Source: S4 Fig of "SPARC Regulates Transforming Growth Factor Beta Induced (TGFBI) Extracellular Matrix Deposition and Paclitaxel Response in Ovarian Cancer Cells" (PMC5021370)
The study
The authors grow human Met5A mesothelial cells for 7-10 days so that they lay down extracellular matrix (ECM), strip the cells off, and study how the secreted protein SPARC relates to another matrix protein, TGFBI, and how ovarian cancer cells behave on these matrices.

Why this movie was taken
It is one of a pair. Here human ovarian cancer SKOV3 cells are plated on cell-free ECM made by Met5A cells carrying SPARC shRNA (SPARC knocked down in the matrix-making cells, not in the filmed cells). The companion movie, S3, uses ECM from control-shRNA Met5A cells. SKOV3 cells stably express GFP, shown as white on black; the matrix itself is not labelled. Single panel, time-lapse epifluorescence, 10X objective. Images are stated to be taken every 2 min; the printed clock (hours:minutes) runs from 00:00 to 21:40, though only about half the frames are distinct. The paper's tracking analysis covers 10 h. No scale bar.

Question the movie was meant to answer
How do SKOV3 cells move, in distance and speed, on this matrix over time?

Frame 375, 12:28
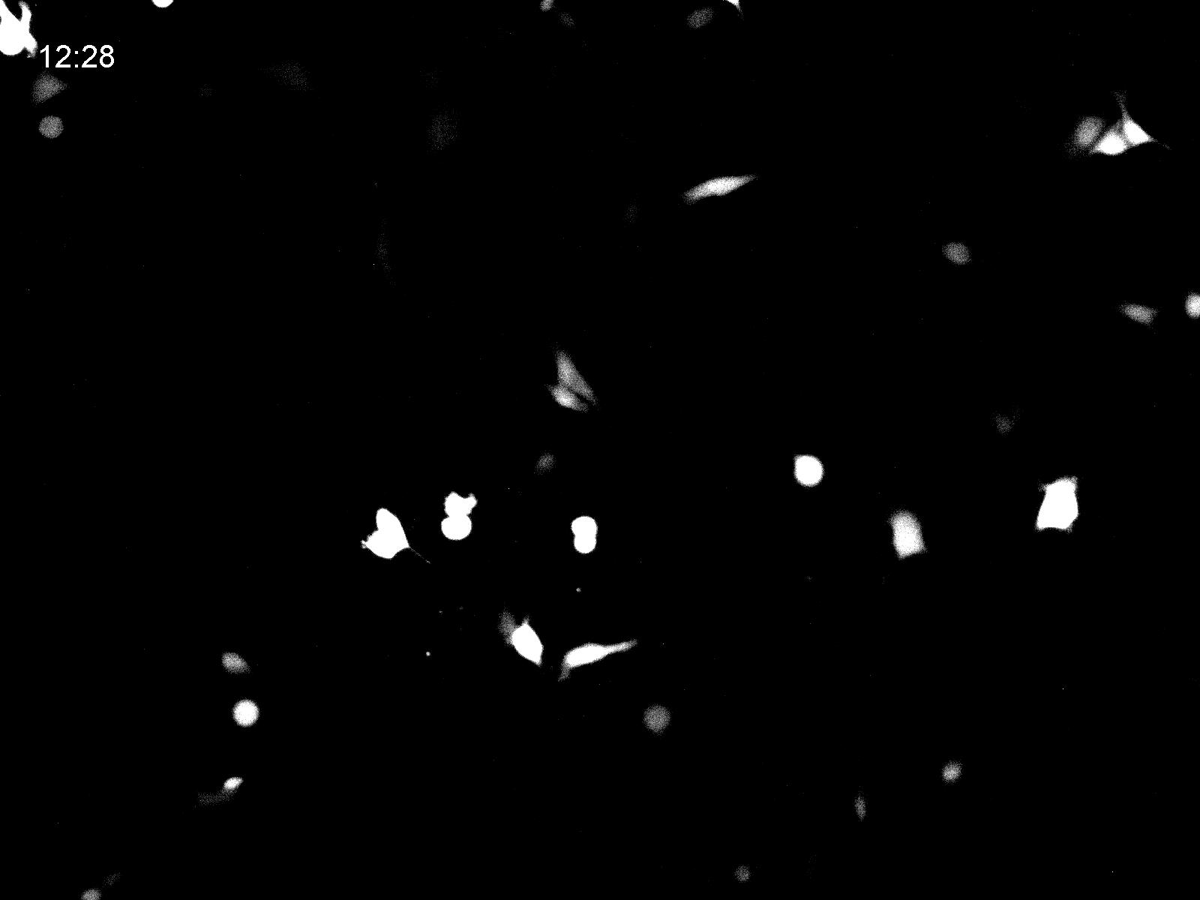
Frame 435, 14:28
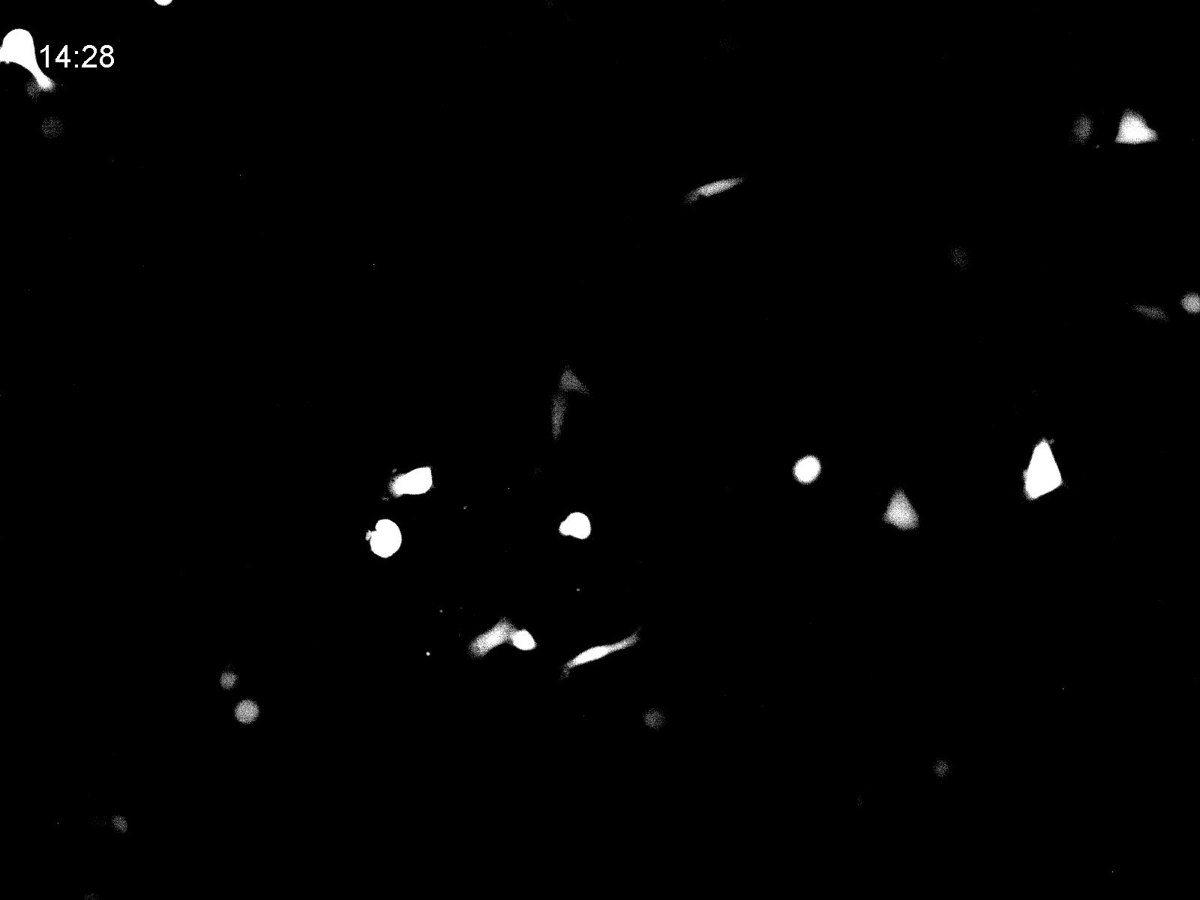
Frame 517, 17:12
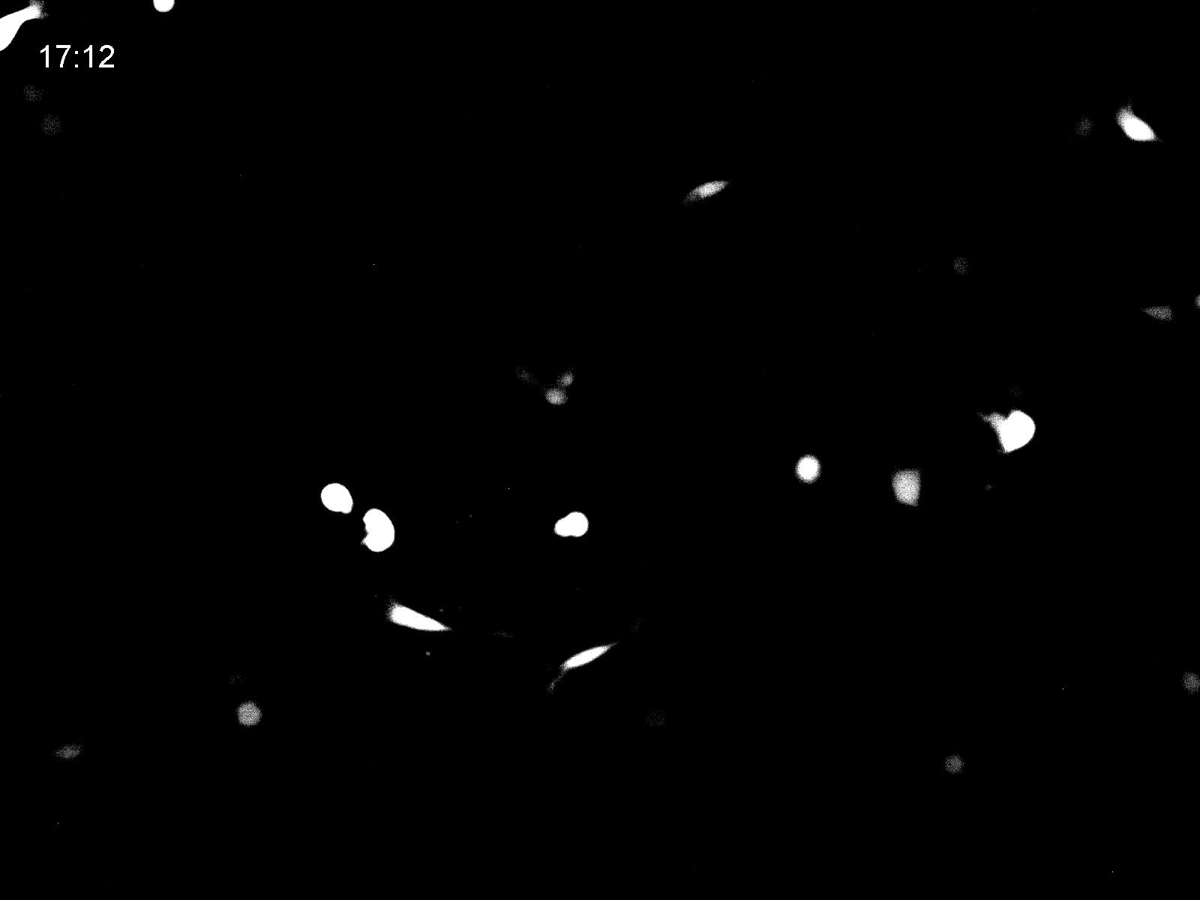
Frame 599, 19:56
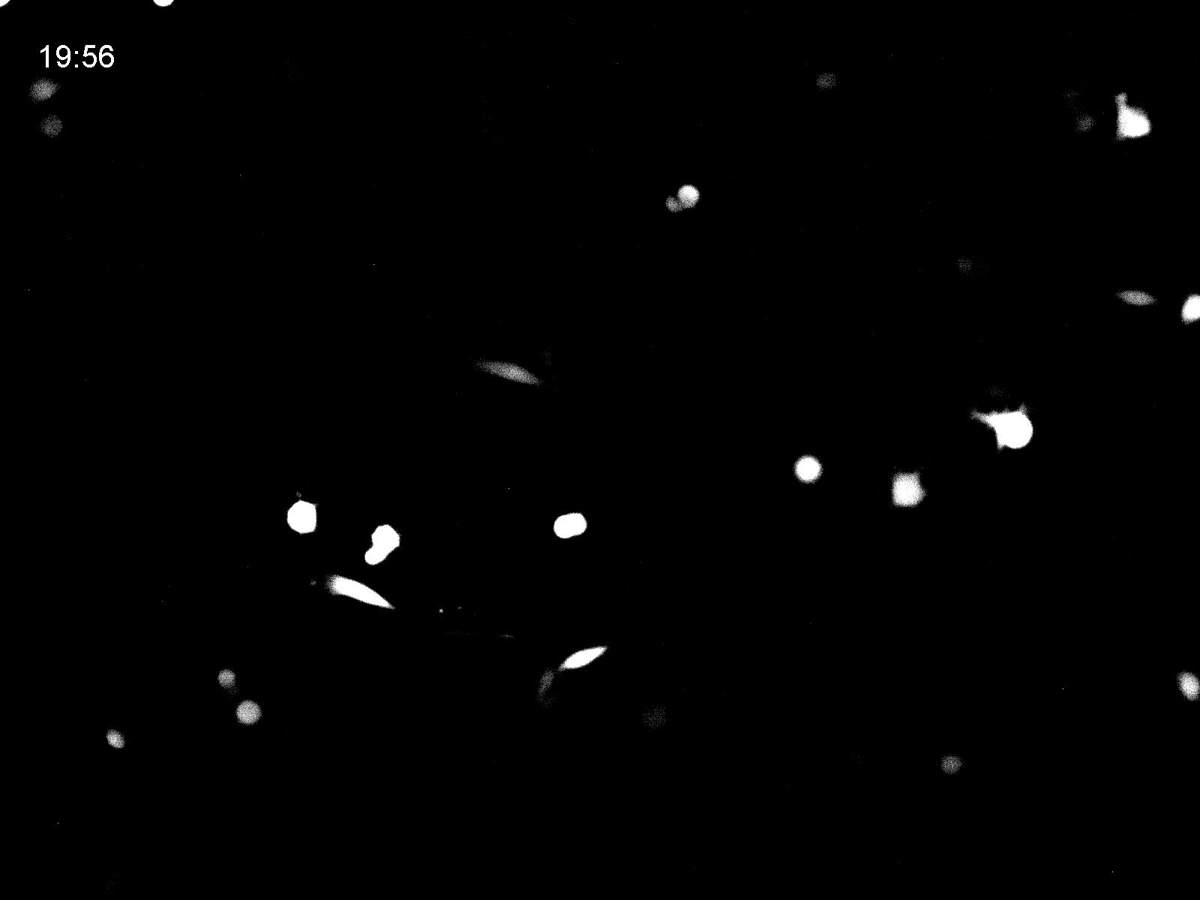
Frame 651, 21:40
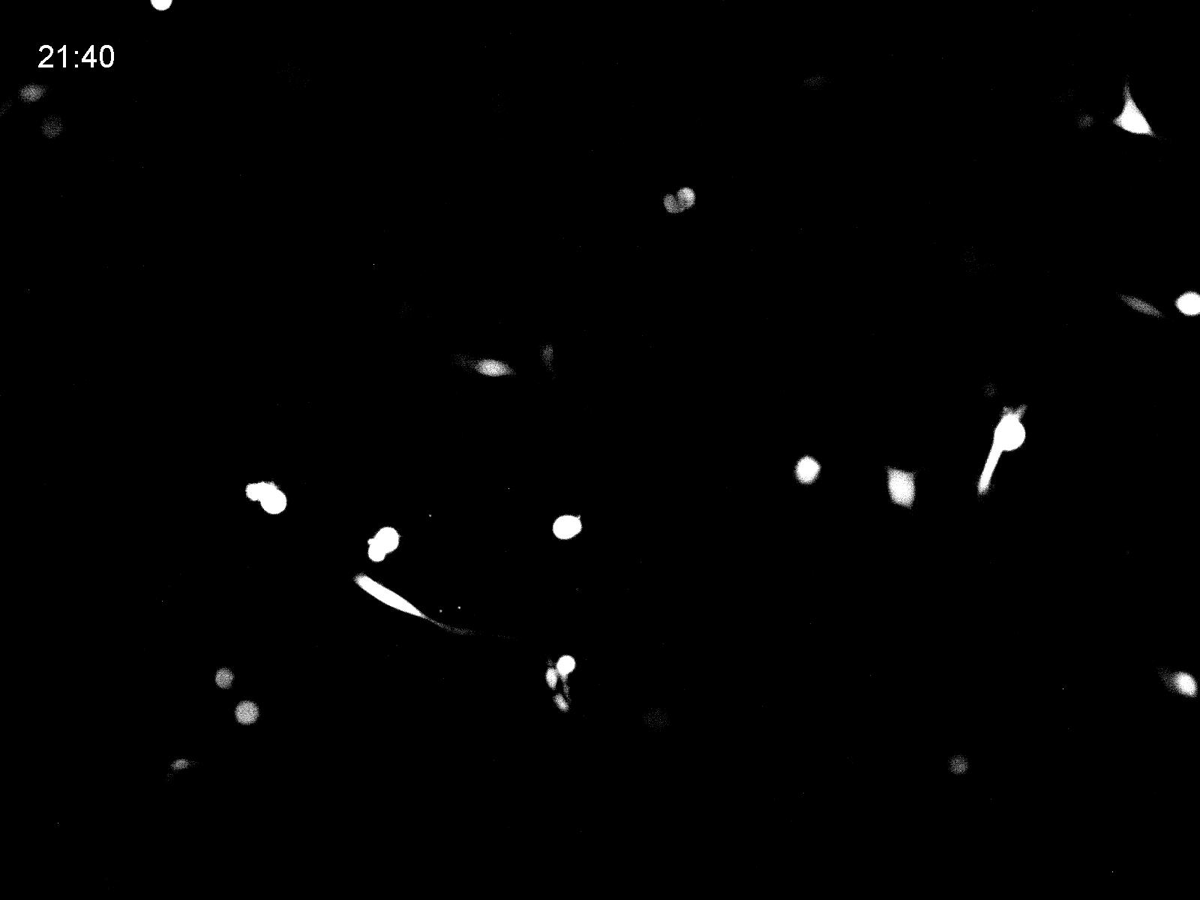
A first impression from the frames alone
The sisters change behaviour together while faint GFP-positive traces lie between them, suggesting a tether many hours after division. The left daughter had migrated away for hours. Around 20:16 it withdraws its left front and then stretches and shifts back. At about the same time its stationary sister rounds up and later becomes beaded. Fine traces and a thread, which look brighter from about 20:08, run from the left daughter's rear toward the sister. A shared retraction fibre or persistent intercellular strand, under tension or carrying cytoplasm, could couple the two events. The timing and traces are seen; a continuous connection is inferred. Coincidence is a serious alternative, because other cells here also reverse or round without a sister.

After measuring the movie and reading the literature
A trailing thread stops short of the sister
A thin bright thread between two sister cancer cells ends where one of them had parked its own tail hours earlier and is not seen to reach the other, and the two cells' shape changes match no better than those of several unrelated pairs in the field.

The tests that would settle this could not be run: there is one sister pair, no membrane label, no unclipped data and no cutting. What follows is one pair, one thread and one episode.

The two daughters of a cell that divides around 05:30-06:12 lie side by side for hours before one crawls left. About 14 h after division both change shape while a thread lies between them.

The thread is real. Its end, near x 515, is where the left daughter's rear tip sat in 9 of 9 sampled frames from 15:44 to 16:48, before the visible rear jumped left. It therefore lies on her own path. It was not visible without a break: it nearly vanishes in dim frames near 18:00-18:24, then fills again from the left. Whether it is one surviving fibre or a new extension along the same path is not known. In the companion movie one cell leaves a similar tail with no cell seen at its far end.

The thread is not seen to reach the sister: 37-46 px remain in 7 of 7 time averages. Against this, scattered dim pixels occur in the gap in 15 of 23 late frames, at a mean no higher than the control. A very dim link is not excluded because the background is clipped.

The first reader's brightening is half right. At matched display level the thread's end dims (4,010 to 2,440) while its middle doubles (911 to 1,760).

The order of events does not fit a pull from the left daughter. At 4 of 4 thresholds the sister's far end withdraws first, 8-30 min before the left front reverses, and she had put out a new lobe about 1.5 h earlier. She later fills that lobe and extends another, which looks like an ordinary change of direction.

The match in time is not special. Sisters rank 8th of 55 pairs for zero-lag length change, in a test that recovers an injected coupling in 10 of 10 cells. Other measures are kinder to the idea: 3rd of 55 for zero-lag speed, 4th for best-lag length, and circular-shift p<0.01, which 9 of 55 pairs reach. One of the left daughter's two length drops has a sister partner, against 18 of 144 in unrelated comparisons; two events cannot separate these.

A fragment drifting past is off the line and not shown to be cargo.

The paper plots only distance and speed. Trailing retraction fibres are known. Seen: a thread, a gap, an order of events. Untested: cause. Nothing new is established, and the tether is not supported.

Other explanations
A. Persistent tether (midbody strand or nanotube) coupling the sisters: about 4%. For: rough timing, thread between the cells, scattered dim gap pixels in 15 of 23 late frames, twofold brightening of the middle. Against: visible thread ends 37-46 px short (7 of 7 averages); sister moves first; the end she withdraws is the one far from the thread; gap signal not above control. A link too dim for the clipped display is not excluded.
B. Shared cause without contact (lineage likeness, local matrix or medium): about 8%. For: overlap within 8-30 min; sisters 3rd of 55 in zero-lag speed match, 4th of 55 in best-lag length match. Against: 8 other pairs also pass p<0.01; flicker is shared.
C. The left daughter is guided back along her own trail: untested, compatible with the best explanation. She re-extends along it twice (from frame 557; from 619).
D. Display artefact: rejected for the thread, accepted for brightening of its end only.
E. Cargo passing along the thread: one fragment, 8-11 px off the line after crossing it; drifting debris is likelier. D and E are not exclusive with the others and carry the remaining about 3%.

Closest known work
Nearest opened: PMC9786993 (by keyword), a review: migrating cells leave long retraction fibres anchored behind them. Same: thin trail behind a moving cell. Differs: membrane label, high resolution, no sisters. Left as new: nothing established.
PMC5190014 (opened by keyword): nanotubes joining ovarian cancer cells including SKOV3-GFP, 24 h time lapse. Same cell line. Differs: threads join two cells; here none is seen to.
PMC8257581 (opened by keyword): cells drawn back over their own footprints. Same: reversal onto own path. Differs: micropatterns and statistics.
PMC7614879 (abstract only): retraction fibres as memory of interphase shape through mitosis. Differs: not daughters hours later.
PMC7994562 (abstract only): thin midbody bridge between new daughters. Differs: at the end of division, not hours later.

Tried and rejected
Duplicate kept frames: none of 325 steps. Thread as noise: rejected (fixed place in averages). Bridge in the gap: not above control, control imperfect. Pair correlations, 11 long tracks, 55 pairs: sisters mid-to-high, not exceptional; positive control recovered in 10 of 10. Circular shift: sisters p<0.01, but 9 of 55 pairs are, against 0.5 expected, so the test is inflated by shared flicker or slow trends. My first reading that the brightening was mostly flicker: narrowed after level matching. My first reading that the thread was one unbroken tail since 16:48: narrowed to inferred. S3 split at 465-541 as sister control: no rounding seen, parentage unclear, not used.

